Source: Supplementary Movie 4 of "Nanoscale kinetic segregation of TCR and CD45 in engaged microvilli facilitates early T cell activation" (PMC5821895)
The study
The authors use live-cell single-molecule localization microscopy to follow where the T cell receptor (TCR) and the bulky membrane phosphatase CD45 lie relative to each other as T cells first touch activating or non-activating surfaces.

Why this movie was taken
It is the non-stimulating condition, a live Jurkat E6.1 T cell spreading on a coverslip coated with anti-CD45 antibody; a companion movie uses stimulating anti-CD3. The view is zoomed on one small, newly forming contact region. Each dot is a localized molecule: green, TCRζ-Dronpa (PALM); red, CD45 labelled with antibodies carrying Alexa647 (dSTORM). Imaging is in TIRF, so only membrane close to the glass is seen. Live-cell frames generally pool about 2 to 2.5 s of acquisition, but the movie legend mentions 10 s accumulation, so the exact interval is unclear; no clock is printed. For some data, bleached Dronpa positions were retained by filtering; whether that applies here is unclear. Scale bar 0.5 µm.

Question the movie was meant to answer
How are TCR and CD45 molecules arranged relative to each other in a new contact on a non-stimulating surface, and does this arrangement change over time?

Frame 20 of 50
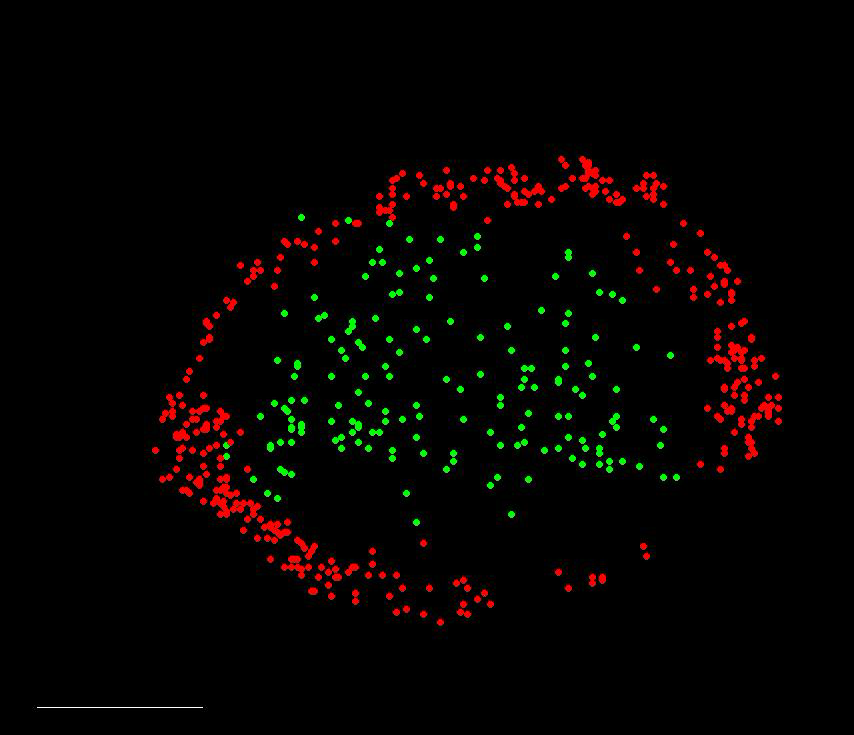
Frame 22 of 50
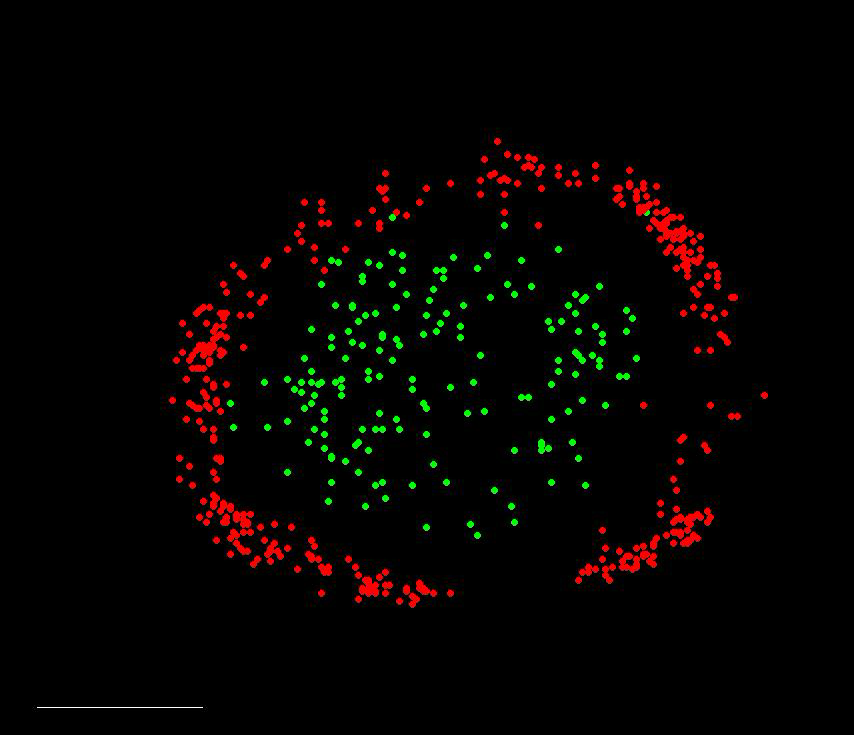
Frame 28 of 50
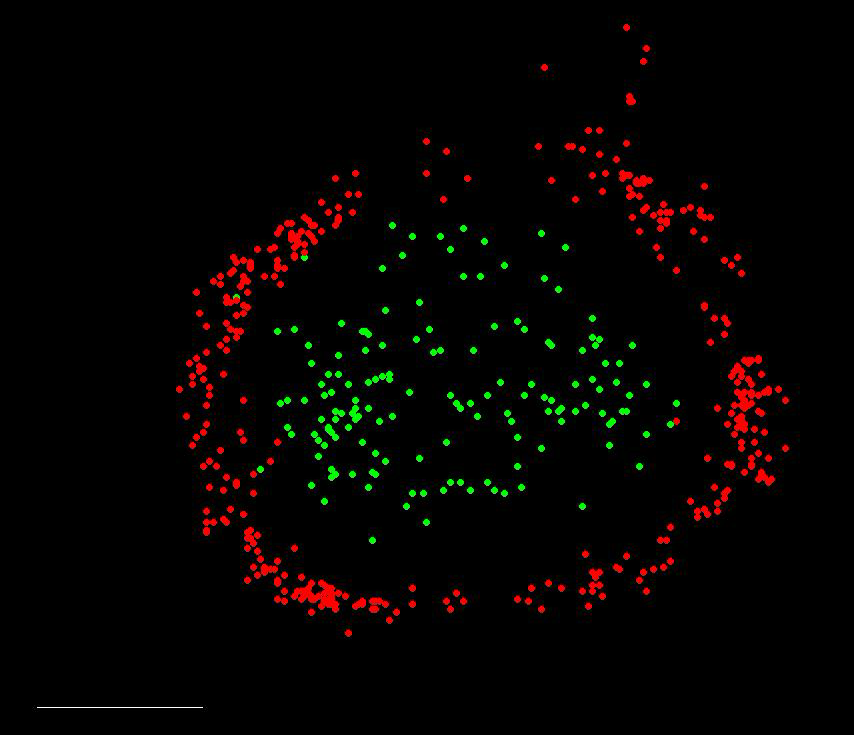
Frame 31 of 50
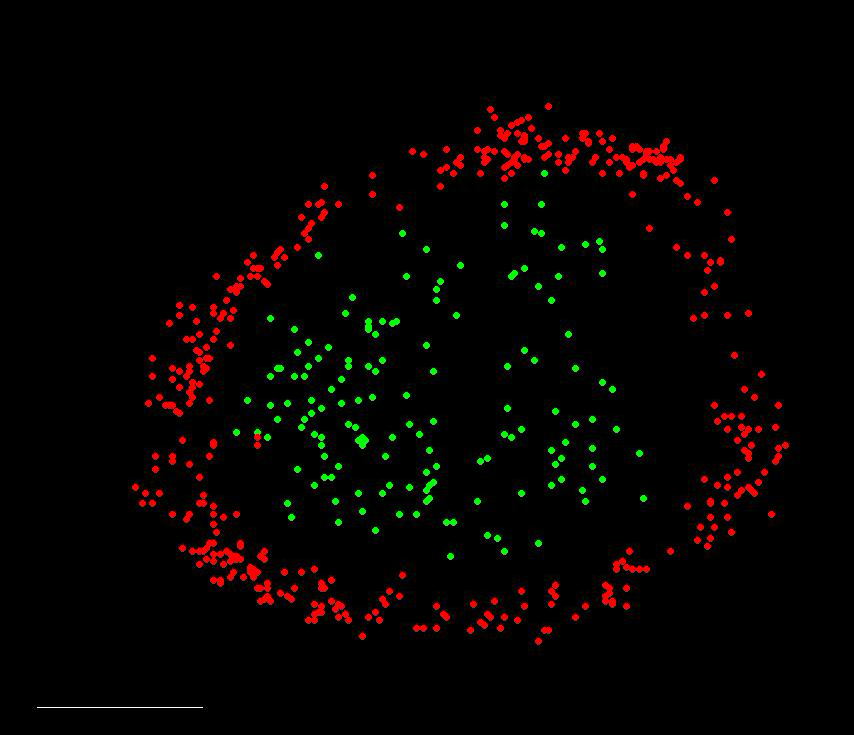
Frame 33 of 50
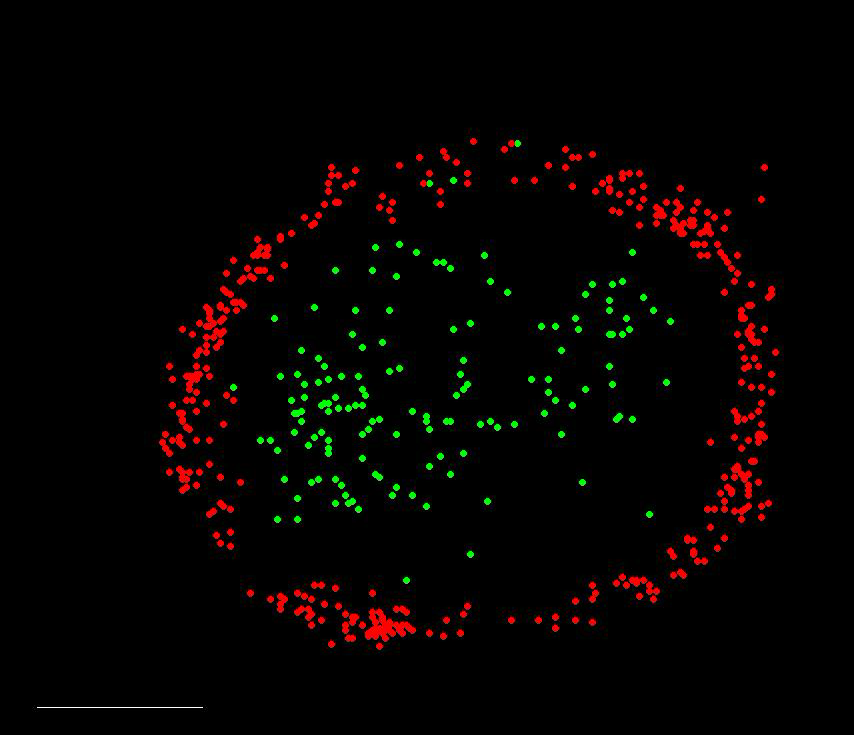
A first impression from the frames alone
CD45 stays out of the interior when its ring opens and where TCRζ is absent. Seen: rim gaps of about 0.3-1 µm open and close, and the lower interior is nearly empty of TCRζ at frame 33, yet only isolated CD45 molecules stray in, even though the glass carries anti-CD45. Established: mobile membrane proteins can diffuse a few tenths of a micrometre within seconds. Inference: neither a continuous rim fence nor crowding by receptors is needed, so the interior membrane itself may exclude CD45 without TCR ligand. CD45 held at the rim is the main alternative.

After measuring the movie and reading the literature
CD45 stays outside the T-cell contact interior
In two contacts of one T cell on non-stimulating glass, the large phosphatase CD45 forms a ring and almost never appears in the middle, but the holes in the ring, measured in one contact, mostly last a single frame and may only be gaps in blinking labels.

On glass coated with anti-CD45, one T-cell contact grows from a small foot on a tether into a disc of about 2.2 µm². TCRζ fills the disc; labelled CD45 forms a ring. The first reader noticed that CD45 stays out even where the ring opens and where TCRζ is missing, and inferred that the interior membrane excludes it.

Two limits come first. The holes in the ring could not be shown to be physical openings, and nothing here tracks molecules or measures membrane height, so the cause is untested.

The empty interior is real. CD45 density falls from 361/µm² at the rim to zero beyond 300 nm in 27.9 µm² summed over 40 frames; mixed-colour specks there are fringes of green dots. A second contact of the same cell, in Movie 2, shows the same clear centre in 7 of 8 sampled frames; the last frame does not. On anti-CD3 the measure finds interior CD45, 3.1/µm², so it is not blind. At frame 33 a 345 nm circle has neither TCRζ nor CD45; frame 50 has nine CD45 in its largest TCR-free circle, near the rim.

The gaps are weaker. The largest is 585 nm, not 1 µm. Low-CD45 sectors persist no more than in shuffled frames (15 vs 14.9), as blinking dye clumps would give. CD45 deeper than 150 nm is no commoner behind gaps (3/58 vs 96/1,058 sectors; three other definitions agree), which fits the reader's view but means little if the holes are not openings.

One measurement bears on the main rival, CD45 stuck at the rim. Of 215 CD45 positions at frame 2, all are deep inside the contact by frame 14 and none has a CD45 nearby. The ring clears its old footprint, so permanent capture by the coat is unlikely. Reversible holding on raised membrane remains: the authors' model places the attraction at 30-40 nm. Unlabelled CD45 inside also remains.

The main result is in the source: Fig. 2a shows this contact, Figs 2e and 5c plot depletion on anti-CD45, Supplementary Fig. 4G sums the images, Fig. 4e models it. Its fixed 4-min cells on anti-CD45 show CD45 among TCR (Fig. 6b), so the clean zone should not be generalised. Tip exclusion without the ectodomain (PMC8222282) and passive segregation from close contacts (PMC8488633) are published. What is left is the gap and receptor-poor-floor argument, from one contact, which this movie cannot establish. I score it low.

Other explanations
1. CD45 retained at the rim by the anti-CD45 coat or cross-linking antibodies (about 0.35, can coexist with the above). For: binding well at 30-40 nm in the model; primary plus secondary label. Against: the ring vacates its footprint (0 of 215); segregation also on anti-CD3 and anti-CD11a. Permanent capture unlikely; reversible retention fits.
2. Unlabelled CD45 bound to the coat fills the interior (about 0.15). For: authors concede staining may not saturate. Against: exclusion on other coats. Untested here.
3. Most rim gaps are blinking or sampling holes (about 0.6), so they test no fence. For: no memory. Against: preferred angles.
4. Membrane composition keeps CD45 off microvillus tips, ectodomain-independent (PMC8222282; about 0.2). Against here: early projected overlap with TCR, which a stalk seen in projection could fake.
5. Interior detection failure or no membrane there (about 0.05): TCRζ is seen there, and interior CD45 is seen in Movie 3.

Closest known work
Nearest: PMC5821895 (source, opened): same contact and exclusion, plotted and modelled. Left over as new: only the tests against rim gaps and TCR-poor floor, and the cleared footprint, in one contact.
PMC8222282 (opened, passages): CD45 pre-excluded from microvillus tips before antigen, ectodomain-independent, cholesterol- and transmembrane-dependent; already compares ectodomain-deleted and longer-transmembrane forms, as the first reader proposed, though not on these coats; no gap test.
PMC8488633 (opened, passages): CD45 passively segregated from close contacts with model surfaces.
PMC11969063 (opened, passages): review, size-based exclusion of CD45 from CD2/CD58 contacts in Jurkat cells.
PMC5539329 (opened, passages): tracked CD45 has fast and slow states; microcluster boundary may be a weak barrier, on anti-CD3.
PMC10036606 (search abstract only): microvillar contacts exclude CD45. Chang et al. 2016 is known here only as cited by the source and a reviewer; PMC4839504, tried from memory, is not in the collection.

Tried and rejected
Spliced frames: none. Loss of red signal: counts steady, 340-426 per frame in frames 17-50. Gap persistence: none above shuffled. Entry behind gaps: no rise at four definitions, few events. TCR crowding: CD45 is higher in TCR-free floor (6.6 vs 1.7/µm²); confounded by nearness to the rim, so it neither supports nor refutes crowding. Low-threshold red pixels and mixed-colour pixels: colour fringes of green dots. Second contact: frame 70 of Movie 2 goes against a clean centre. CD45 diffusion values were not found in passages read, so no refill time is claimed.

